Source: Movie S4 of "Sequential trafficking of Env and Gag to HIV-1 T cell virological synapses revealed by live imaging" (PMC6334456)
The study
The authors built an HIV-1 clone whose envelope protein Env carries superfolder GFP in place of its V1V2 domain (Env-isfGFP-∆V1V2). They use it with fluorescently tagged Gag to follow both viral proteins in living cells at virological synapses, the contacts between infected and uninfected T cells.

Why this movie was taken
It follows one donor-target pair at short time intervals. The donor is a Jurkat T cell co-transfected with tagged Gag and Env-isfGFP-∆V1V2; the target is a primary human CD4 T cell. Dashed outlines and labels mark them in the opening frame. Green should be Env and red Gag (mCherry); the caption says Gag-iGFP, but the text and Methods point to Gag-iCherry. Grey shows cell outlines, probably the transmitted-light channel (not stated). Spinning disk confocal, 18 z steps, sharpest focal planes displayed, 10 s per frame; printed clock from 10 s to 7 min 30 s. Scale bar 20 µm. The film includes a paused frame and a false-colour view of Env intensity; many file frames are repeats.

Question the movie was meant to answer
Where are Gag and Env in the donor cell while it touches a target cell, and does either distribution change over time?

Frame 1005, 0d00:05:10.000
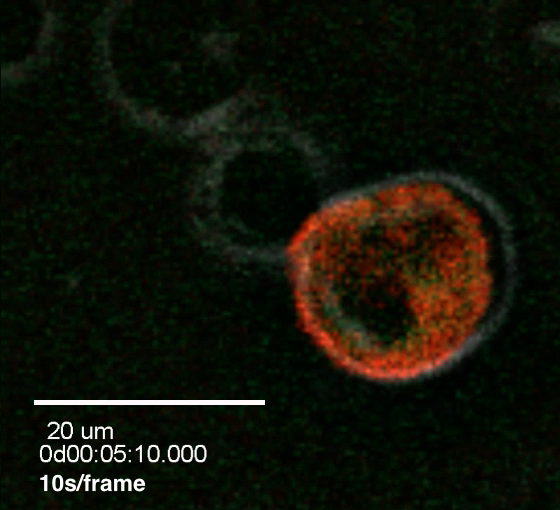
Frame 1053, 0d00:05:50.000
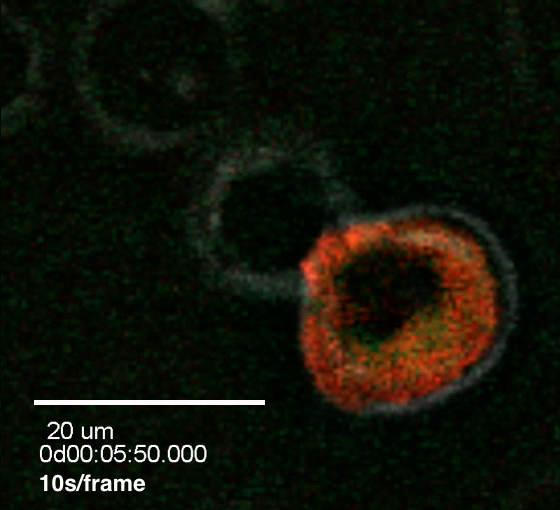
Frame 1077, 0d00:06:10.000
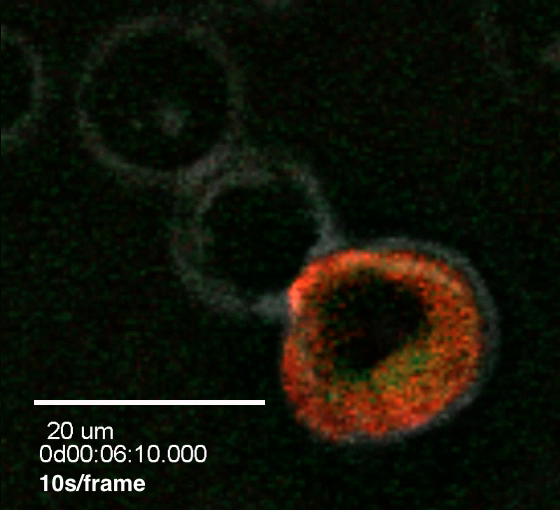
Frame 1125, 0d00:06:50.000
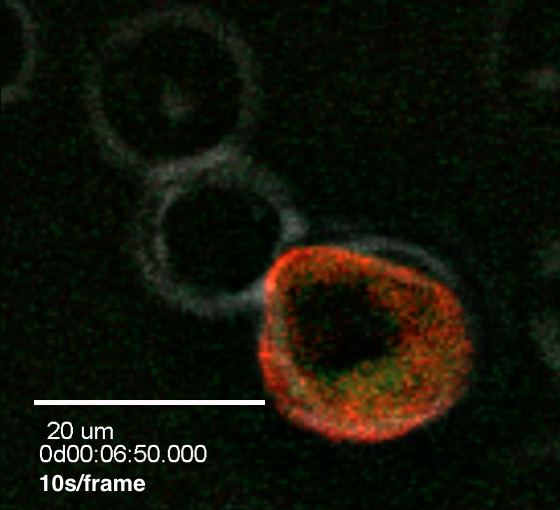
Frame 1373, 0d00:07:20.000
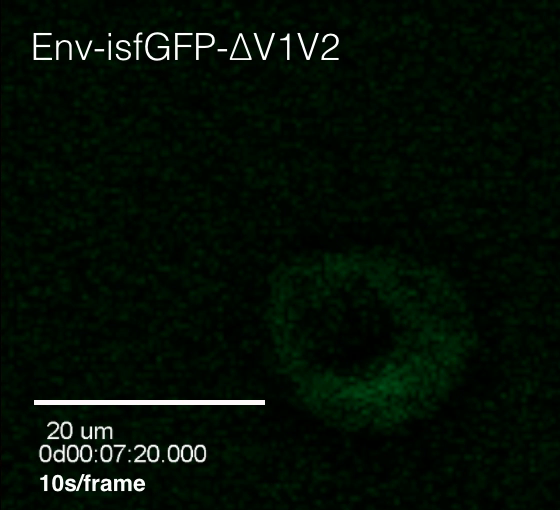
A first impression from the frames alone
Lasting Gag enrichment begins as the donor edge is pulled into a corner. Seen: the contact edge is drawn to a point at about 5:10, and from 5:20 to the end Gag there is the brightest part of the rim, including in the Gag-only view at 7:20. The enrichment lasts while the shape changes from point to blunt nose to corner. Inference: pulling through the adhesion, or the curvature it creates, may promote Gag assembly. Alternatively, folded membrane puts more Gag in each pixel. Deformation as a trigger, rather than a consequence, is not covered by the background.

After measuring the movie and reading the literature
Viral Gag gathers where cells touch and pull
In this one infected cell the HIV protein Gag does become brightest at the drawn-out corner touching the target, but a weak build-up was already there before the corner formed, so the movie does not show that pulling triggers it; it is the Gag 'button' the paper itself reports.

The tests that would decide the cause cannot be run on this material: no membrane dye, z-stack or mechanical perturbation. What follows is one donor cell, with two other donors for comparison.

An infected Jurkat cell stays attached to a primary T cell for seven and a half minutes. The first reader saw the contact edge drawn to a point near 5:10, Gag brightest there afterwards, and proposed that pulling or bending promotes Gag assembly.

The enrichment is real. Gag on the rim facing the target, relative to distant rim, averages 0.97 in the first two minutes and 1.34 in the last, and is at least 1.23 in 14 of 14 time points from 5:20. Gag-only panels give 1.05 and 1.46. Env does not step up with it.

The beginning is less clear than claimed. Contact Gag exceeds distant rim in 20 of 20 time points from 2:00 to 5:10, before the point, with no significant trend in contact curvature. This early rise is small and unsteady: the first frame and the last before the step are both 1.06. At 5:20 the ratio jumps to 1.36, but half or more of that is dimming of distant rim, and the nuclear outline changes most in that frame. A change of displayed plane, or rotation, is probably mixed in (inference).

Curvature alone does not predict Gag: curved rim away from the contact averages 0.81 of the median, against 1.52 at the contact. Against my reading, Gag follows curvature arc by arc within the contact after 5:20 (rho 0.79), and with the widest band also frame by frame (rho 0.62, p=0.02; 0.13 and 0.37 with narrower bands). Such coincidence gives no direction.

Other movies do not settle the order. The right-hand contact in S6 bulges before it brightens; the other button there and the one in S7 are already bright and already protruding when filming starts. So of two contacts with a visible onset, one shows Gag first, weakly, and one the bulge first.

The paper reports the central fact for this movie: Gag starts even, then forms a button at the contact. Lateral gathering of Gag patches is established, as is Gag on uropods that become synapses. Gag's preference for curved membrane concerns much smaller structures.

Verdict: seen, a known Gag button lying on a deforming contact. Untested, whether deformation helps recruitment. Unsupported, that it is the trigger.

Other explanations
1. Pulling or curvature triggers Gag assembly. For: coincident step; within-contact correlation after 320 s; S6 right, 1 contact, bulge to 1.5 µm with tip Gag 0.5-0.75 before Gag about 1.3. Against: earlier weak Gag rise; Gag-poor curved rim off the contact; speed of jump; the dim S6 bulge may be out of focus. About 0.07.

2. Plane switch or rotation reveals an existing button. For: nuclear overlap 0.45, smaller outline, far-rim dimming at 5:20. Against: enrichment lasts 14 of 14 later time points. Whole explanation about 0.12; contributor to the step about 0.6.

3. Folded membrane raises signal per pixel. For: untested, no dye. Against: Env does not step up; off-contact corners are not brighter. Env is weak and largely internal, so an imperfect control. About 0.06.

4. Uropod becoming the synapse. Not testable without a marker; a form of the best explanation.

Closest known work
Nearest, opened: PMC6334456 (source; same movie, same Gag button). What is left as new is only that the button lies on a drawn-out corner, in one cell.
PMC2965768 (opened): Gag patches move laterally to the uropod, which becomes the synapse. Same: Gag on a protrusion at the contact. Differs: marker-defined polarity rather than a corner formed after contact.
PMC3185721 (opened): review; lateral patch recruitment and buttons. No shape trigger in passages read.
PMC8260224 (opened): Gag prefers membrane curved by IRSp53; differs in scale (tubes and ~100 nm buds against a corner of about 3 µm radius).
PMC2709449 (abstract only): MLV assembly about 10-fold more frequent at contacts.
PMC2756521 (tried, not available).

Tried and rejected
Raw channel differences: replaced after pure panels showed green leaking 0.34-0.39 into blue. Some high curvatures in a check reflected ragged masks; smoother contours were used. S6/S7 measurement failed twice and was used only after correction, with S7 read beside images; thin stalks still under-fill its band. Grey outlines as membrane reference: rejected, visibly offset from the fluorescence. Calling the S6 upper-left and S7 buttons 'Gag before shape': rejected, both already protrude at the start. Searches found no report of force-triggered Gag recruitment at T-cell synapses.

